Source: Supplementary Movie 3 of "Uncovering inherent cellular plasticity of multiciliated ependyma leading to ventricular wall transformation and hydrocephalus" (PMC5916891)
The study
The authors examine how stable the mature state of ependymal cells, the multiciliated glial cells lining the brain ventricles, is, and how the transcription factor Foxj1 bears on it, using cultures, mouse genetics and live imaging.

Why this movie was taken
It follows labelled ependymal cells in a living piece of lateral ventricular wall (wholemount) kept in high-serum proliferation medium (10% FBS plus EGF and bFGF; the control medium has 2% FBS without these factors). The tissue is from a foxj1-CreERt2/+; R26R-tdTomato mouse, given tamoxifen at postnatal day 7 and imaged at day 14. The single grey channel shows tdTomato, which marks cells that were expressing CreERt2 from the foxj1 locus at induction and their descendants. Blue dots are tracking marks added by the authors, not signal. One panel, one image per hour, 35 h in total (36 frames). No clock or scale bar is visible in the frames supplied.

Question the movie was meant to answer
Do labelled ependymal cells divide or not in this medium, and what do their shape and position do over time?

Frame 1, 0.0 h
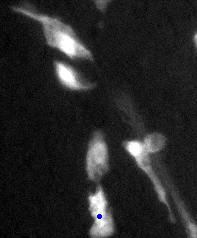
Ependymal cells are multiciliated glia that form a single-layered epithelium over the brain ventricles. They are normally joined in a cobblestone sheet, and their beating cilia move cerebrospinal fluid. They arise from radial glia, stop dividing, and depend on the transcription factor Foxj1 to build, and perhaps maintain, their motile cilia. Here tdTomato fills cells that had foxj1 promoter activity at P7, plus any progeny. The dark areas between them are therefore probably occupied by unlabelled cells, not empty, and cilia cannot be judged from this signal. The label does not prove maturity: in other work, early postnatal induction of a Foxj1-CreERT2 knock-in also labels some olfactory bulb neurons (PMC5789075), and mice with one such allele have incompletely differentiated ependyma (PMC10661798). Serum, EGF and bFGF supply a mitogenic push. The test is whether these cells re-enter the cycle or only change shape and place.

At the start, the labelled cells are scattered and already far from uniform polygons. One pair lies close together, and its upper cell extends a long tapering process. Another bright cell sends out a long thin process and abuts a dimmer round body, which could be a rounded cell, a bleb or a dying neighbour. The tracked cell is broad and irregular, with a slight waist that one frame cannot distinguish from two overlapping cells. Labelled cells in the paper's low-serum movie also begin ragged and process-bearing, so immaturity or dissection may explain irregularity at the outset as well as the medium could. No division figure is evident yet.

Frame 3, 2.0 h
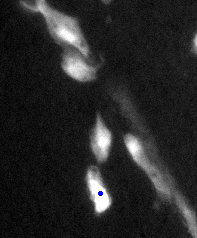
The labelled cells are remodelling and shifting within hours, without any sign of division. The tracked cell draws in its broad lower end, loses its waist and becomes one compact, bright body, which makes two overlapping cells less likely. It moves up behind its neighbour, which sharpens into a spindle with a pointed leading tip. In the upper pair, the lower cell closes the gap and now touches or overlaps its partner. Cells travel different distances while the one at the right edge barely moves, so tissue drift alone cannot explain this. Actomyosin contraction and changing adhesion probably drive it, though recovery from dissection could contribute as well as the mitogens.

The round body beside the process-bearing cell shrinks in the first hour and is gone by the second, as that cell's process thickens. A retracted bleb fits best, but clearance or loss from focus remains possible. No cell rounds up and splits.

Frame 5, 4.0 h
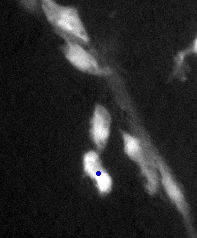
The labelled cells keep remodelling by extending and withdrawing processes, and none has clearly divided. The cell at the right edge grows a thin process by 3 h that branches by 4 h, probably by actin-driven exploration. The tracked cell's neighbour instead blunts its pointed tip, so that tip was transient.

The tracked cell travels further up than the cells around it, lengthens into a rod, then shows two bright lobes joined at a bent waist. Early cytokinesis is possible, and hourly images could miss a brief mitosis, but no rounding precedes it. A bending cell fits too, and the returning waist reopens the possibility of two overlapping cells.

The "long process" noted earlier now looks like at least two cells: a short-tailed cell separates from a spindle cell whose body advances along the strand. The strand's faint upper end now meets the tapering lower cell of the upper pair, suggesting that cells or processes align along a shared path.

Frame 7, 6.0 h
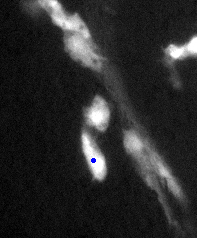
The tracked cell behaves as one motile cell rather than a dividing one. Its two lobes merge, it puts out a fine process at its upper end by 5 h, and by 6 h it is a smooth tapered spindle, still advancing. The waist at 4 h was therefore probably a bend, and early cytokinesis or two overlapping cells now look less likely.

Its neighbour also moves up but shortens and broadens around a bright centre. That could be contraction, tilting or the start of mitotic rounding, so the next hours matter.

The right-edge cell fills its thin process into a thick, two-lobed arm and keeps only one slender branch, probably as cytoplasm, perhaps with the nucleus, flows forward. The short-tailed cell lengthens its tail well down the strand while the spindle cell's body advances beside it. The upper pair packs tightly and shows small dark pockets, perhaps vacuoles or folds, which may hint at stress. No cell has split.

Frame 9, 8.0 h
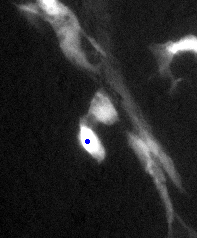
The labelled cells go on changing shape and exploring their surroundings without dividing. The tracked cell's neighbour becomes smooth and rounded at 7 h, but by 8 h it is a single dimmer, wedge-shaped cell with a tapered top. That rounding was therefore probably a passing contraction rather than mitosis. The tracked cell shortens and thickens as it closes on this neighbour, and a faint process or veil now bridges them, perhaps an adhesive contact. Its higher brightness probably reflects compaction, not more foxj1 activity, because tdTomato expression no longer depends on that promoter after recombination.

The right-edge cell spreads a thin, lamella-like sheet from its arm. Its lower process curls into a loop at 7 h, then retreats to a small branched tip, consistent with fast actin turnover. In the upper pair, the largest dark pocket opens into a gap between two arms, so it is better read as space between processes than as a vacuole. Beside the strand, the short-tailed cell's rounded body flattens and stretches, while its tail ends in a fine fork.

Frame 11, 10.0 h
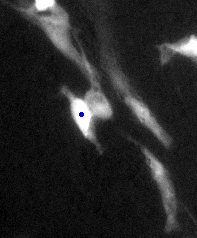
The tracked cell now moves in a burst and still does not divide. It barely advances by 9 h, while its faint upper veil spreads past its neighbour. By 10 h the veil has become a distinct leading process, and the body has jumped forward beside the neighbour, leaving a thin trailing process. This resembles the process-first, body-second movement of migrating neurons and glia, probably powered by actomyosin. The veil was therefore at least partly an exploratory process, not just an adhesive bridge.

The neighbour largely holds its place, and its tapered top meets the upper pair's lower cell, whose two arms have converged into one downward process. In the strand, the two cells separate in opposite directions: the spindle cell withdraws its lower tip as its body moves up, and the short-tailed cell's body slides down into its tail, which ends in a splayed foot. Such divergence argues for active motility over drift. The right-edge cell withdraws its lower process, keeping a small lamella.

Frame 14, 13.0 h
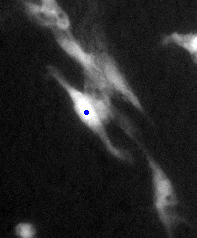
The tracked cell stops advancing and becomes bipolar instead of dividing. Its upper process thins to a filament by 11–12 h, then regrows longer and thicker by 13 h, while its trailing process lengthens into a curved arm. Such stop-and-go polarity suggests process dynamics without steady traction, perhaps because it stays pressed against its neighbour.

The neighbour flattens and dims beneath or beside it, consistent with spreading. A faint strand now links it to the short-tailed cell, though which cell owns the strand is unclear. That cell spreads sideways at 11 h, then tapers again as its body shifts further down. The spindle cell bunches up at 11 h and pulls its body upward, leaving a fine trailing fibre, and converges with the lower cell of the upper pair. Labelled cells thus gather into a chain-like group.

A smooth round labelled body enters from below, isolated and without processes. It could be a detached, dying or premitotic cell; no split is visible.

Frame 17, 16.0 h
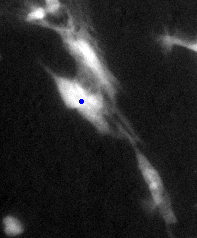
The tracked cell gives up its bipolar shape and broadens, still without a convincing division. Its upper process withdraws by 15 h, leaving a blunt end, then a fine filament reappears. Its lower arm swings a foot onto the short-tailed cell's strand at 15 h, then shortens and merges into a wedge-shaped body by 16 h. The side lobe is probably the neighbour, already distinct at 13 h and now overlapping it. Cytokinesis is less likely because no rounding came first.

The spindle cell and the upper pair's lower cell slide alongside each other until they look like one bright spindle, so the chain is tightening, probably through adhesion, though fusion cannot be excluded. Above them, the upper cell condenses into two bright bodies around a gap. Contraction, fragmentation or division at the view's edge are all possible.

The right-edge cell's body leaves view, trailing a thin, splay-tipped arm. The round body drifts and deforms but stays single over three hours, weakening the premitotic reading.

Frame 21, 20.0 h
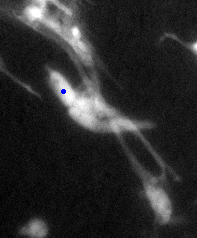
The tracked cell now very probably enters division, about 19 h into the recording. It is still a long spindle at 18 h, but by 19 h it has withdrawn its upper process and become a compact, intensely bright sphere, as expected when cortical tension rounds a mitotic cell (PMC4148660) and thickens it. Rounding alone is not proof, because interphase cells that lose adhesion can also round (PMC10165398). By 20 h the sphere is replaced by three swellings in a row: an upper one carrying the mark, a second below a notch, and a dimmer third where two thin strands begin. Two of these are probably daughters already respreading, but the neighbour overlaps them, so this frame cannot say which. Unlike the earlier waists, this shape follows full rounding. Hourly images miss cytokinesis itself, so the daughters' separation needs confirming. If it holds, a cell of the foxj1 lineage has re-entered the cycle, though its maturity and cilia remain unknown.

The apparently merged spindle above also resolves: its bright core withdraws upward from a dimmer, descending part, favouring overlap over fusion. The short-tailed cell compacts further down, still tethered by thin strands, while a new process extends in from the left toward the dividing cell.

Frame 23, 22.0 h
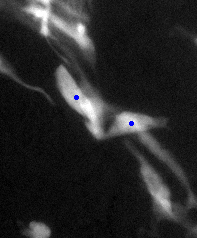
The tracked cell's division gains support, because two separately marked cells now spread and move apart, although the split itself fell between hourly images. The authors' second mark appears at 21 h on a compact body further along the strand, at the dim third swelling of the previous hour, which has brightened and become set off by a dark cleft. The lobe just below the notch instead blends into the upper cell's outline, where it could be part of that cell or the neighbour lying over it.

By 22 h the upper cell is a long spindle and the other a wedge with a blunt side process. Their tapered ends still meet at a point, which could be adhesion or a remnant of the cytokinetic bridge. Both have quickly regained elongated, process-bearing shapes rather than a flat epithelial form. The upper outline holds roughly twice the sister's tdTomato signal, so it may include more than one cell, and parentage is not certain from shape alone.

The short-tailed cell thins into a spindle and its tail no longer visibly reaches the wedge-shaped cell, while the process beside it thickens and lengthens downward. It may be the neighbour's, since that cell's process pointed this way before the division. The process from the left keeps growing toward the upper cell.

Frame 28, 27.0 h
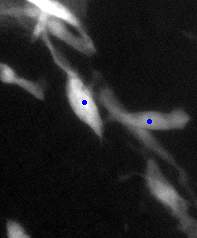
The bodies of the two presumed daughters now move apart and take on independent shapes, which further supports a completed division. Their tapered tips still meet at 23 h, but over 24–26 h the contact stretches into a barely visible strand that never clearly breaks. A lasting cytokinetic bridge or a drawn-out adhesion would both look like this. The upper cell's waist and bright lower lobe smooth into a single body by 24 h. This body still holds roughly twice its sister's tdTomato signal, more than an even split predicts, so unequal division, a cell hidden in the upper outline, or a mistaken sister remain possible.

The upper daughter then shortens into a plump spindle, and its top meets the fine strand from the upper group, through contact or overlap. Its sister extends away from it from 25 h. A dim second arm reaches back up from 26 h, giving it a curved bipolar outline, though the arm could belong to the overlapped neighbour. Neither cell rounds again or rebuilds a cobblestone form.

The cell on the left thickens its process before its body enters view, again process first. The short-tailed cell swaps its upper tail for a fine side process. The isolated round cell near the edge of view becomes two-lobed at 25–26 h, then looks single again at 27 h, more like blebbing or bending than division.

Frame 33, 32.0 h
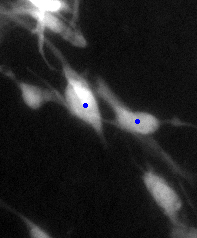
The two daughters remain separate, process-bearing cells about 12 h after the presumed division, with no second mitosis. The upper daughter hardly moves but broadens. The strand above it resolves into two processes: by 32 h a fine one from the upper group ends in a free tip, while a broader one runs into a slanting bright core with a straight edge. That core could be local thickening, but a second cell or process lying across the daughter fits better.

The sister drains its thick outer arm into a thin, beaded process by 28 h, then compacts into a bright oval by 32 h, probably as cytoplasm returns to the body. It keeps its processes, so this is not yet mitotic rounding. At 31 h the dim upper arm is partly set off from the sister's rounded end, so it may be another cell passing over it. A fine strand still joins the daughters, thin but continuous with the earlier contact.

The left cell's body moves in by 29 h, then stalls as its veil meets the upper daughter, perhaps through contact-dependent slowing. The short-tailed cell loses its side process. The isolated round cell becomes a smooth dome at 28 h, then apparently respreads into a long spindle at 29–30 h. If it is the same cell, this fits a living cell that had lost attachment, and argues against death.

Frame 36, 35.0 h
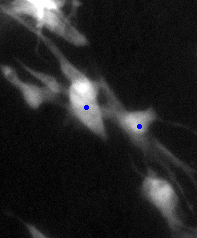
The two presumed daughters end the movie as separate, still-remodelling cells, with no second mitosis. The sister's compaction was transient: it stays rounded at 33 h, then becomes angular by 34 h and pushes out a blunt side arm while its fine outer process fades, probably as it respreads. The strand that still links the daughters widens into a faint veil by 35 h, which suggests broader contact or an overlapping process.

In the upper daughter, the slanting bright core gathers into a rounded cap by 34–35 h, with the broad process running into it and a clear step in brightness at its lower border. Another cell lying over the daughter explains this better than local thickening, so that process may not be the daughter's. The upper group's free-tipped process withdraws. Beside the left cell, whose body stays put, a fine process swells into an arm. The short-tailed cell shortens and broadens.

Over 35 h, then, a foxj1-lineage cell very probably divided while elongated and migratory rather than part of a cobblestone sheet. Whether it was mature, had lost Foxj1 or cilia, or needed the mitogens cannot be judged from this field, which has no markers of cell state.

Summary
Ependymal cells are normally postmitotic multiciliated glia, held in a cobblestone sheet over the ventricles. They depend on Foxj1 to build, and perhaps maintain, their cilia. Here tdTomato marks cells with foxj1 promoter activity at P7 and their progeny, under strong mitogenic drive. Labelled cells were already irregular or elongated at 0 h, so some epithelial form was lost earlier or never reached. Over the next hours they extended and withdrew processes and moved independently, probably through actin remodelling and contraction. The tracked cell became a spindle by 6 h, jumped forward behind a leading process at 8–10 h, and stalled as a bipolar cell by 13 h. After broadening and lengthening again, it rounded into a bright sphere at 19 h and very probably divided by 20–21 h. The bodies of the two marked cells touched at 22 h and moved apart by 24–26 h, though a faint strand kept linking them. They regained processes and kept remodelling to 35 h, without a second mitosis or a return to cobblestone form. A separate round cell apparently respread into a spindle at 28–30 h, so rounding alone did not mean division or death.

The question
The movie answers this partly. One labelled cell very probably divides: it is a sphere at 19 h, three swellings lie in a row at 20 h, and two cells are marked from 21 h, with their bodies apart by 24–26 h. Hourly images miss the split, no nuclear marker shows chromosomes, and an overlapping neighbour complicates parentage. The upper marked cell holds roughly twice its sister's tdTomato signal, which an even split does not predict. No other cell divides convincingly in view, so the movie cannot give a division rate. Shape and position are answered clearly: cells elongate, extend processes and migrate (0, 6, 10, 13, 22 and 35 h).

The paper's overview movies support an effect of the medium on shape. In low serum, cells stay ragged and largely in place over 60 h. In high serum, they become long, parallel spindles from about 20 h, and the labelled area grows from about 18% to 47% of the field, against 15% to 19% in low serum. These are single fields, display contrast changes, and area also grows by spreading, so neither gives a division rate. Whether the divider was mature needs Foxj1 and cilia markers. The label alone cannot say, because mice with one Foxj1-CreERT2 allele have incompletely differentiated ependyma (PMC10661798), and early postnatal induction also labels some neurons (PMC5789075).

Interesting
1. The tracked cell extends a process before its body jumps forward (8–10 h), and the left cell enters view the same way (17–29 h). This resembles the two-step, saltatory migration of neurons (PMC7490296). I am fairly sure of the pattern, not the mechanism. Imaging every few minutes with nuclear and centrosome labels, with and without blebbistatin, would test it.

2. Several cells align and slide along one diagonal path, some in opposite directions (6–13 h). The high-serum overview shows similar parallel alignment across a whole field, absent in low serum, so it is probably a tissue-scale response. Cells may share a substrate, such as a vessel, matrix or unlabelled processes, or adhere to one another; the cause is speculative. Staining the imaged tissue for laminin, vessels, GFAP and N-cadherin, then blocking integrins or cadherins, would separate these.

3. The presumed daughters differ in brightness and behaviour: the upper is brighter and stays nearly in place, while its dimmer sister extends, compacts and respreads (24–35 h), and a faint strand still links them. This could reflect unequal division, different surroundings, or a hidden overlapping cell; with one pair, confidence is low. A nuclear label and a midbody marker would settle parentage and the strand. Following many pairs, then staining for Foxj1, cilia, GFAP and Ki67, would test for unequal fate.

